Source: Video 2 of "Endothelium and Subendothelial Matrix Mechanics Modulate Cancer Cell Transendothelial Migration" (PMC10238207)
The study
The authors grow a monolayer of human umbilical vein endothelial cells (HUVECs) on a thin collagen gel, add MDA-MB-231 human breast cancer cells on top, and image cells and gel live to study the mechanics of tumour cell passage across endothelium. Some experiments alter the gel, the culture time or endothelial RhoA.

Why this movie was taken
It appears to belong to a set of five (Videos 2 to 6) used to follow single tumour cells and track collagen displacement. The condition is not labelled; it is probably the control gel, but this is unsure. Green: tumour cells, LifeAct-GFP (F-actin). Magenta: HUVECs, LifeAct-mCherry (F-actin). Red: fluorescently labelled collagen fibres. Live confocal stacks, probably 60x. Large panel: view from above (xy); right and bottom strips: side views through the depth. White lines appear to mark the section positions; the yellow lines are not explained. Printed clock 0 to 300 min; 11 frames, so about 30 min apart. No scale bar.

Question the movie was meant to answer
How do the position and shape of the tumour cells, relative to the endothelium and collagen, behave over time, and does the nearby collagen change?

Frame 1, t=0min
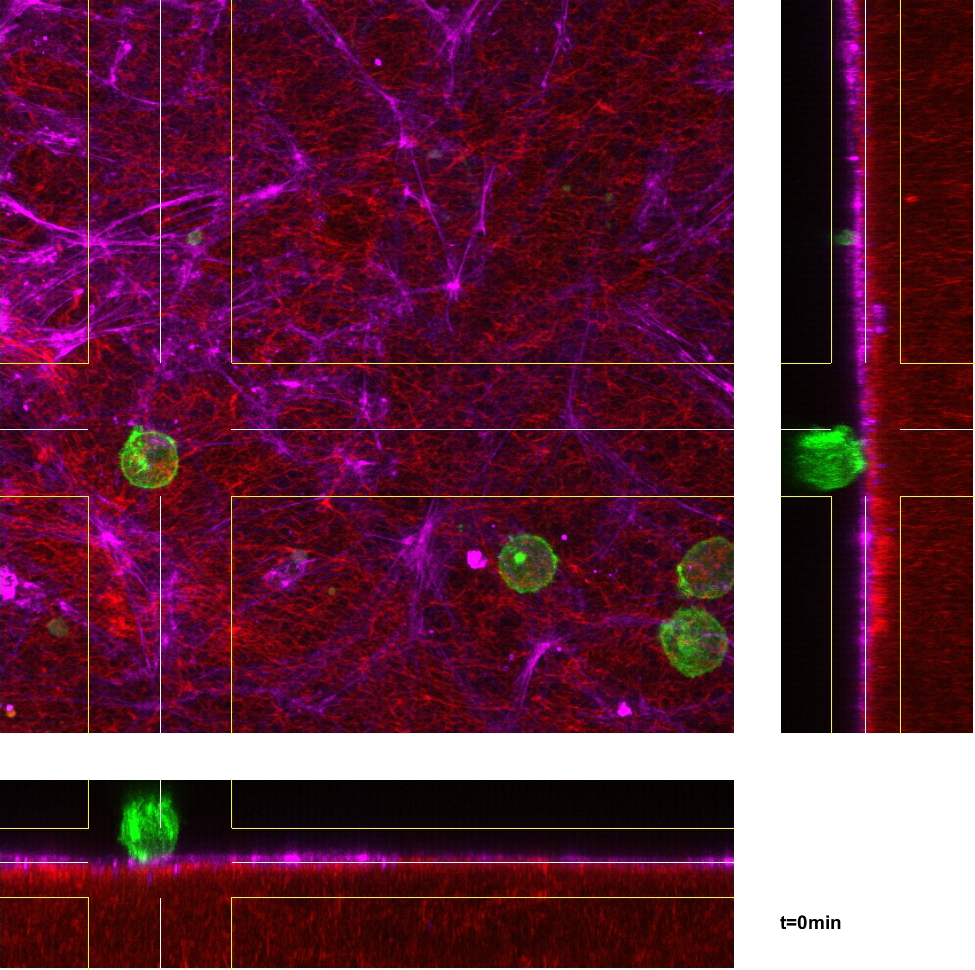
The system is a model vessel wall: HUVECs form a thin sheet on fibrous collagen, with MDA-MB-231 breast cancer cells added from the lumen side. Endothelial cells normally hold this barrier through cadherin junctions tied to actomyosin, while integrins anchor them to the matrix. In other work, tumour cells cross by adhering, opening a junction or occasionally a cell body, then spreading into the matrix below. The experiment asks how the tumour cell, endothelium and collagen deform one another during that passage.

At the start, the tumour cells are attached but have not crossed. Four are nearly spherical, with LifeAct marking a cortical F-actin shell, as expected of rounded cells under cortical tension that have barely spread. In both side views the sectioned cell stands almost wholly above the endothelium, its base just meeting it. Endothelial signal is weak and patchy beneath that base, which could be an early opening, but uneven LifeAct-mCherry expression or shading by the cell could look the same.

The HUVECs are already contractile-looking, with stress fibres converging on star-shaped foci. Collagen is brighter near some of these and just under the sheet, so the endothelium has perhaps compacted it already, although signal loss with depth may contribute. This is the baseline for any tumour-driven change.

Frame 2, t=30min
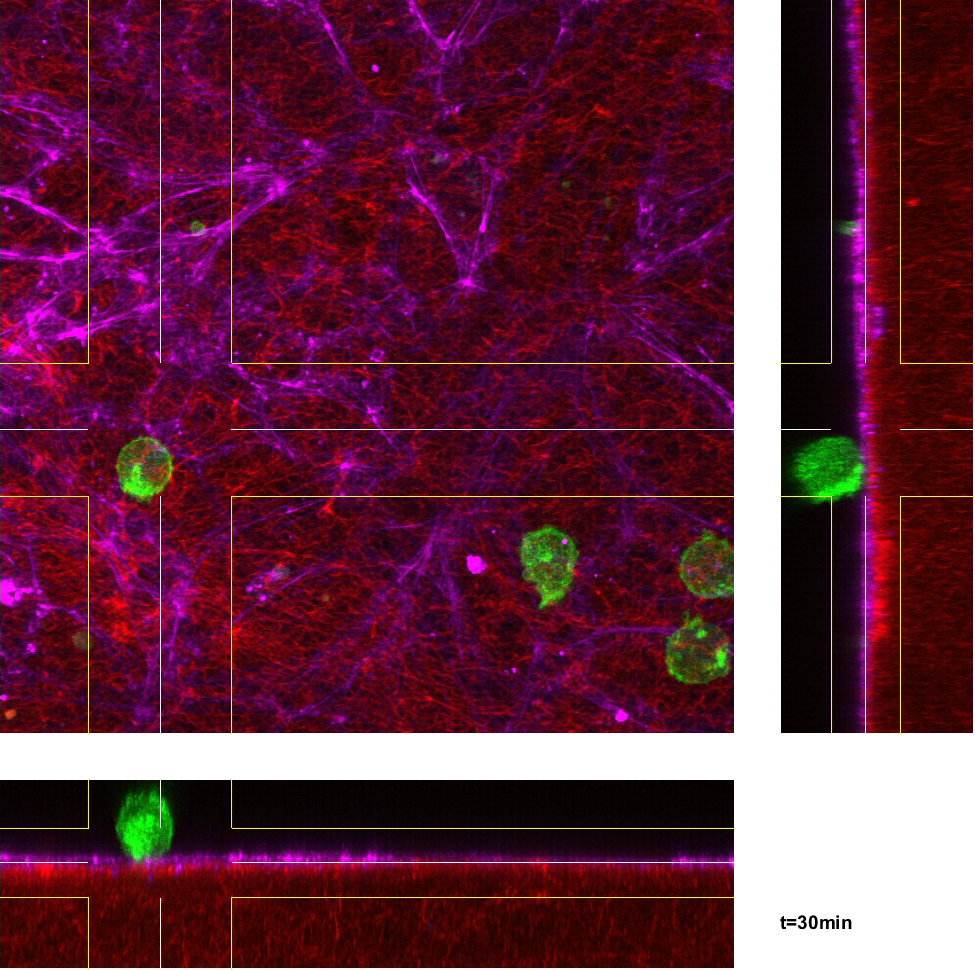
The tumour cells are starting to break symmetry while still on the lumen side, a step that comes before spreading or invasion. The sectioned cell stays round and above the endothelium, but its LifeAct signal has shifted from a small patch on one edge to a broad one on the opposite side, reaching down toward the base in the side views. Actin is probably assembling there as the cell probes the HUVEC surface; the cell has moved only slightly, so this may not be its lasting front. The neighbour near mid-field has gone further, from a sphere to a teardrop with a tapered protrusion, suggesting local adhesion or cortical release. Whether that tip passes under the endothelium cannot be judged, because no side view cuts it.

The HUVECs rearrange too: some stress-fibre foci fade while others shift or gather thicker bundles, including far from any tumour cell, so much of this is probably their own contractility. Collagen fibres near the sectioned cell keep largely the same pattern, with no obvious tumour-driven pull yet.

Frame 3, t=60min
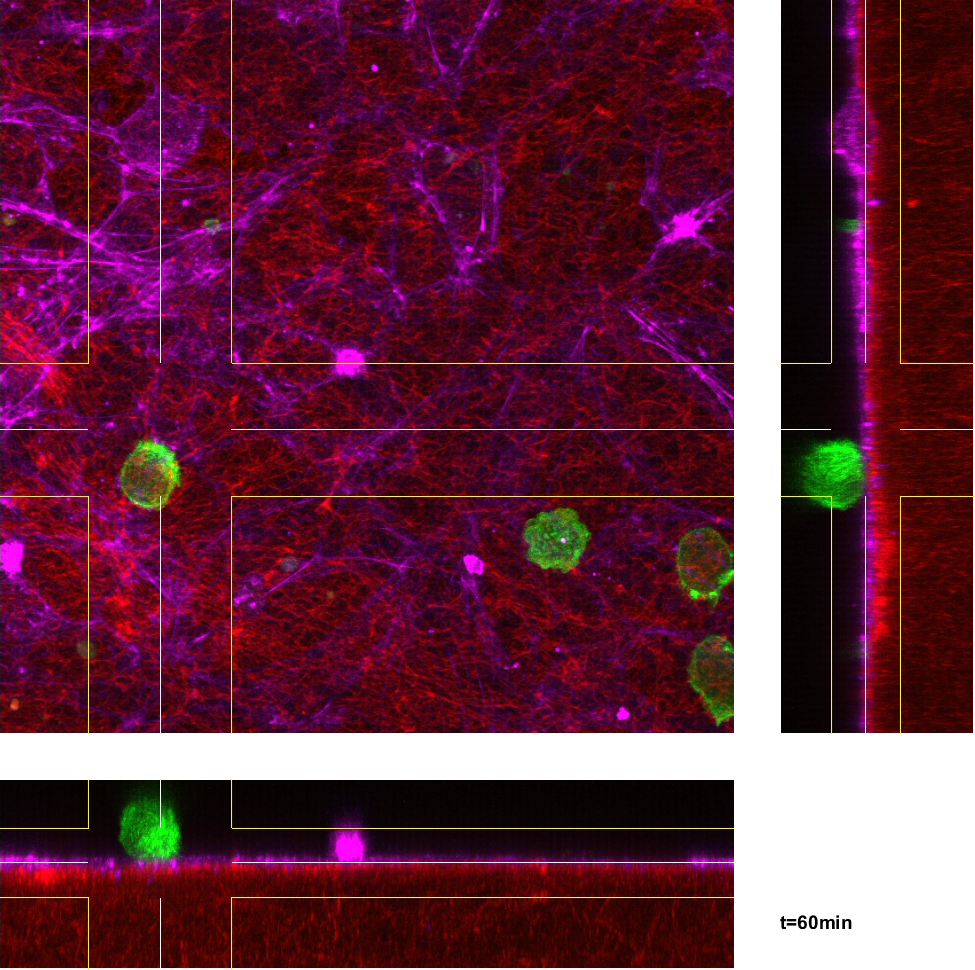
The tumour cells are still probing from the lumen side, and their polarity is unstable. In the sectioned cell, the LifeAct-rich cortex has swung to nearly the opposite side, so the earlier patch was not a lasting front. This cell is slightly shorter and broader, perhaps settling, but has not crossed. Endothelial signal now lies beneath its base, but the side views show the whole cell although it sits off the section line, so they probably project a slab in which nearby HUVECs could hide a small opening. The mid-field neighbour has withdrawn its tapered protrusion and become round with a scalloped edge, suggesting blebs or short ruffles on a still-contractile cortex. The two cells near the field edge have broadened or lengthened, one tipped with actin-rich bumps.

The HUVECs change more. Compact, actin-dense bodies appear away from the tumour cells; one stands above the sheet in section, and another keeps radiating fibres. These could be mitotic, or dying and extruding, cells; their small size favours the latter. Dark, sharp-edged openings also appear in the HUVEC sheet well away from the sectioned cell, probably where contracting neighbours have pulled apart, so the barrier can part without a tumour cell. Collagen beside the sectioned cell shows no clear tumour-driven displacement.

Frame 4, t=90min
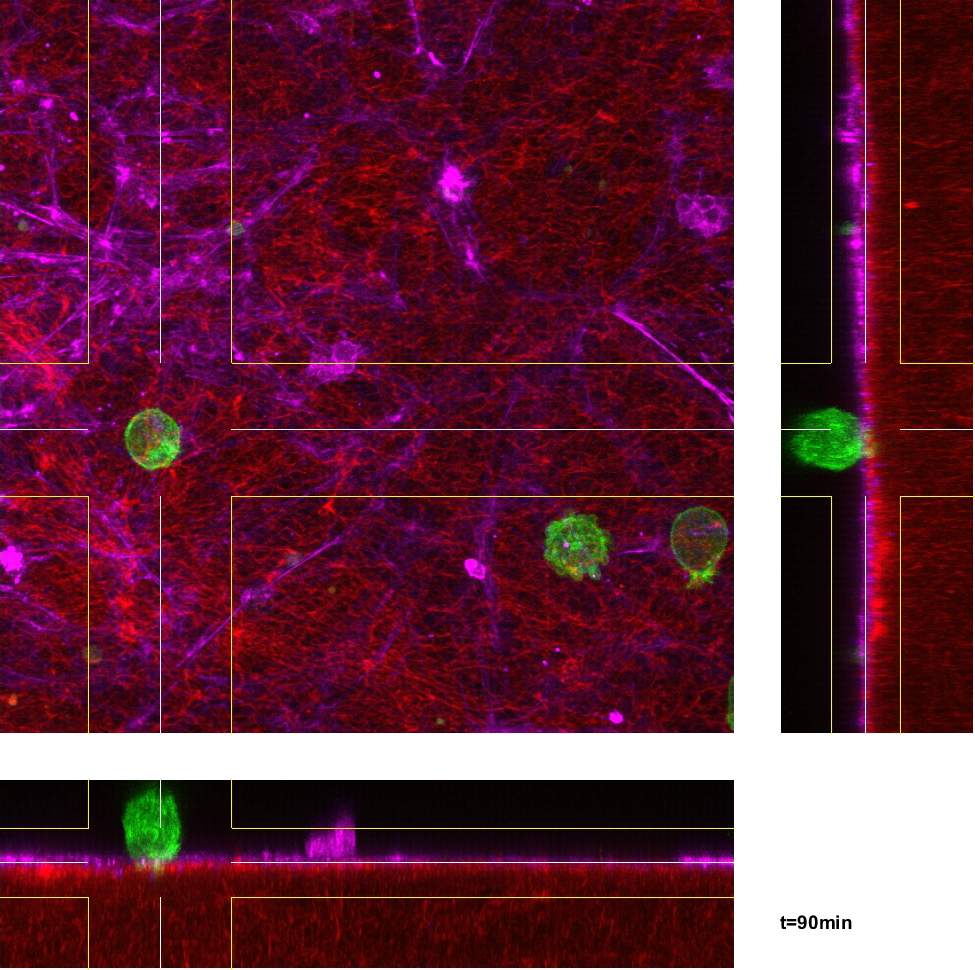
The sectioned tumour cell may now be starting to breach the endothelium. It has crept about half a diameter along the HUVEC sheet and become taller and narrower, with a smoother outline from above. At its base, a small patch of LifeAct reaches through the endothelial level and overlaps the top of the collagen in both side views, probably a basal protrusion; axial blur could mimic it, so persistence matters. Most of the body remains lumenal, and the collagen around it shows no local gathering or clear pull.

The mid-field cell blebs more strongly, while its neighbour narrows to an actin-fringed tip, showing different cortical states.

The endothelium is active on its own. The two compact HUVECs become larger, blebbed bodies, one covered in closely packed blisters and stripped of its radiating fibres, which favours death, though blebbing after division remains possible. A third HUVEC has now rounded into a compact, actin-dense body with a trailing fibre. The main opening in the sheet seen at 60 min has largely closed, so neighbours can reseal such gaps within about half an hour.

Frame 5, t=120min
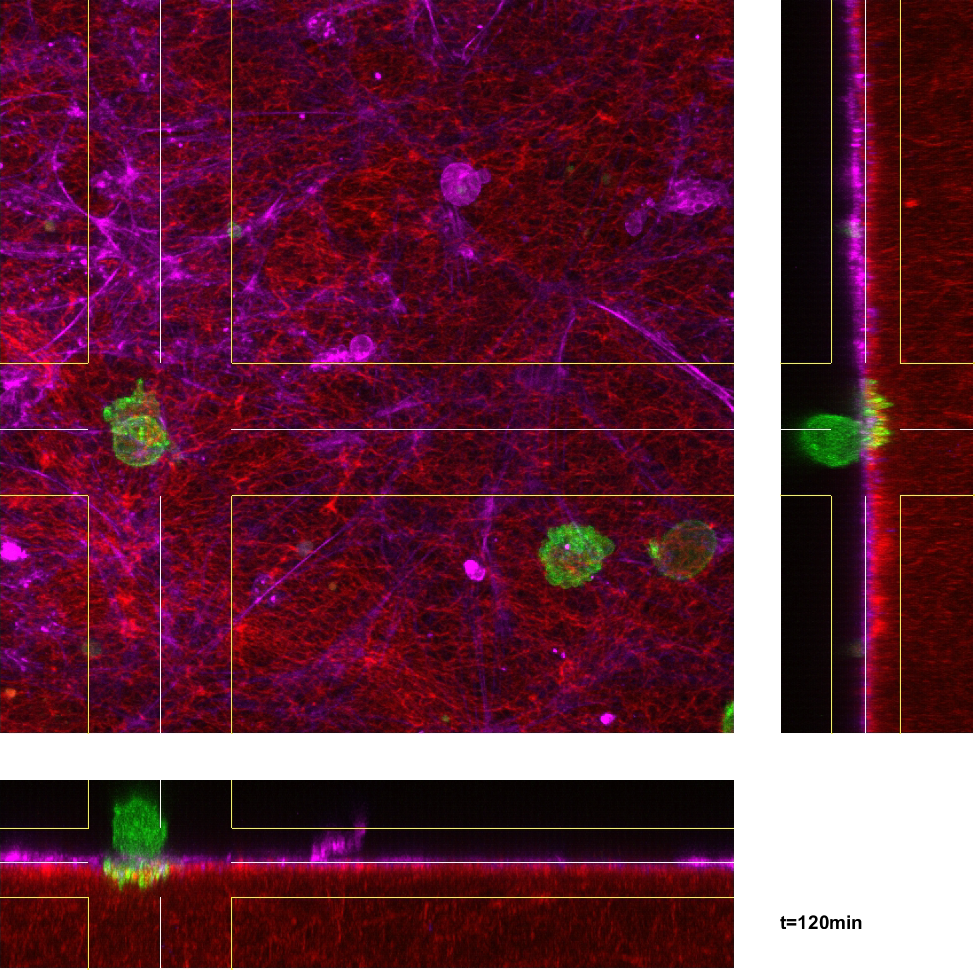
The sectioned tumour cell has now breached the endothelium and is spreading its front beneath it. The small basal patch seen at 90 min has persisted and grown into a broad, LifeAct-rich foot in the top of the collagen in both side views. Seen from above, this foot reaches past the round body on one side with a ragged, pointed edge, which axial blur could not produce. The body stays lumenal and is slightly smaller, so cytoplasm is probably starting to move through the opening. Actin assembly and new collagen adhesions probably drive the foot, whose finger-like tips may be invasive protrusions. The route, junction or cell body, is unresolved. Collagen behind the cell, on the side away from the foot, shifts toward it by about 7% of a rounded-cell diameter; this could be an early pull by the foot, but shifts of this size also occurred before the breach.

The other tumour cells remain uncommitted: the mid-field cell still blebs, and its neighbour rounds up as its actin-rich tip relocates. The three compact HUVECs now carry smooth, balloon-like blisters with weak cortical actin, strengthening the case for death over division.

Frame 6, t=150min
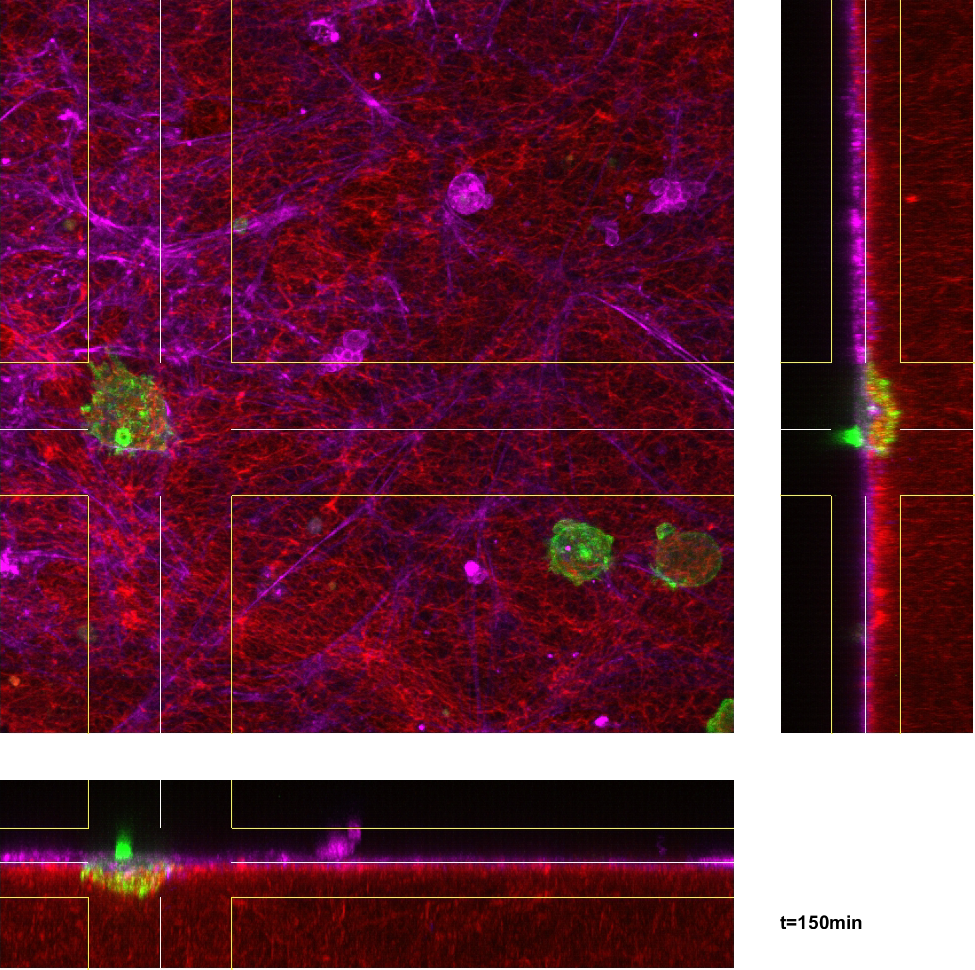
The sectioned tumour cell has nearly finished crossing in this interval, a fast phase after more than an hour of probing. Its large lumenal body has gone, leaving a small, LifeAct-dense stub above the HUVECs, while the rest forms a broad lens in the upper collagen, wider and somewhat deeper than the 120 min foot. From above, the stub is a compact actin ring and the spread body is fringed with spiky protrusions. Probably the front anchors to collagen and pulls while cortical contraction squeezes the rear through a narrow pore; the ring may be the constricted tail.

The collagen now moves with the cell. Fibres behind it shift toward it by about 14% of a rounded-cell diameter, and those ahead move less in the cell's direction of travel, so the matrix around it is compressed, by about 4% in area. Distant collagen barely moves and the deep gel beneath follows only partly, so this is real deformation, not drift. Traction from the tumour cell fits the timing, but HUVECs may share in it: straight stress-fibre bundles now border the cell's trailing edge and flank, and the sheet has opened dark gaps farther ahead. Endothelial signal over the cell is weak, and resealing is not shown.

The mid-field cell blebs less and its neighbour redistributes cortical actin; neither shows clear crossing.

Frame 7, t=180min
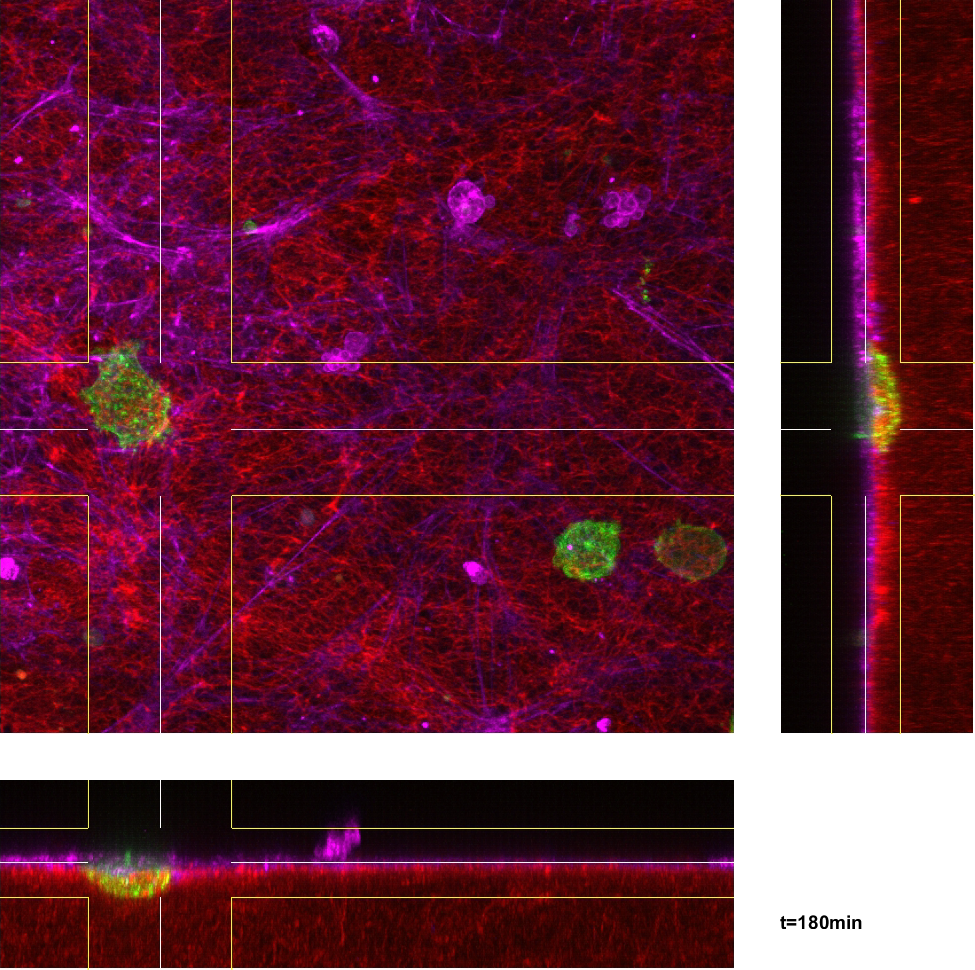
The sectioned tumour cell has now brought almost its whole body across the endothelium. The LifeAct-dense stub and its ring have gone from the lumenal side, leaving only a thin spike through the endothelial level, probably the last of the tail or a retraction fibre. Depth and footprint barely change, so this interval looks like rear retraction rather than deeper invasion. The body settles into a smoother lens, with punctate LifeAct and pointed corners that may be collagen adhesions or protrusions. Endothelial signal over it remains weak, so closure of the pore is unproven.

Collagen keeps gathering around the cell. Fibres on one side move toward it by about a tenth of a rounded-cell diameter while those on the opposite side scarcely move, so the matrix between shortens, again by about 4% in area, and fibres condense into a bright bundle along that opposite flank. The cell may be reeling in collagen, but HUVEC stress fibres still run along its edge, so the source of force is not separable here.

The two mid-field tumour cells lose prominent blebs and become more compact or oval, without evidence of crossing. Among the HUVECs, a star-shaped stress-fibre focus loosens, suggesting local tension release, while one blebbed body persists as a grape-like cluster of blisters, further favouring death.

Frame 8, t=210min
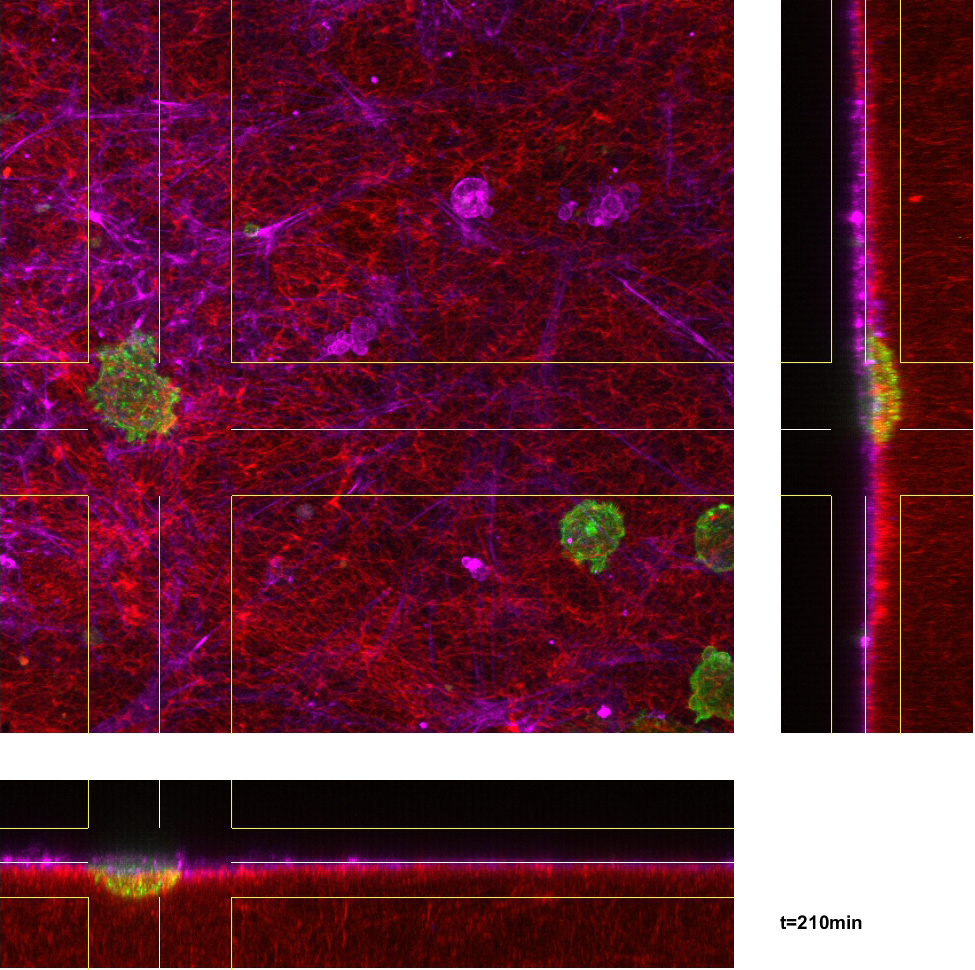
The sectioned tumour cell has probably finished crossing and is now settling beneath the HUVECs. The last LifeAct spike through the endothelial level is gone, and the body lies in the upper collagen as a lens no deeper than before. Its edge stays ragged and its LifeAct punctate, so actin is still turning over, perhaps at collagen adhesions, while the cell creeps slightly sideways. Endothelial signal above it looks more continuous, consistent with a closing pore but unproven without a junction marker. Collagen beside and beneath the cell shifts with it by less than a tenth of a rounded-cell diameter, but no longer gathers around it more than elsewhere, so the strong local compression has eased with the end of transfer. The fibres condensed along one flank remain.

The other tumour cells diverge: the mid-field cell extends a short LifeAct-rich knob, its neighbour moves toward the field edge, and a cell that had almost left at the field corner returns blebbing. Beside it, the dim, ragged margin of a spread cell just enters view. None is cut by a side view, so none can be scored as crossing.

Among the HUVECs, a long stress-fibre arc gives way to a new star-shaped focus, a local redistribution of tension. One blebbed body leaves the side view but persists from above, just outside the yellow lines, which therefore probably bound the projected slab.

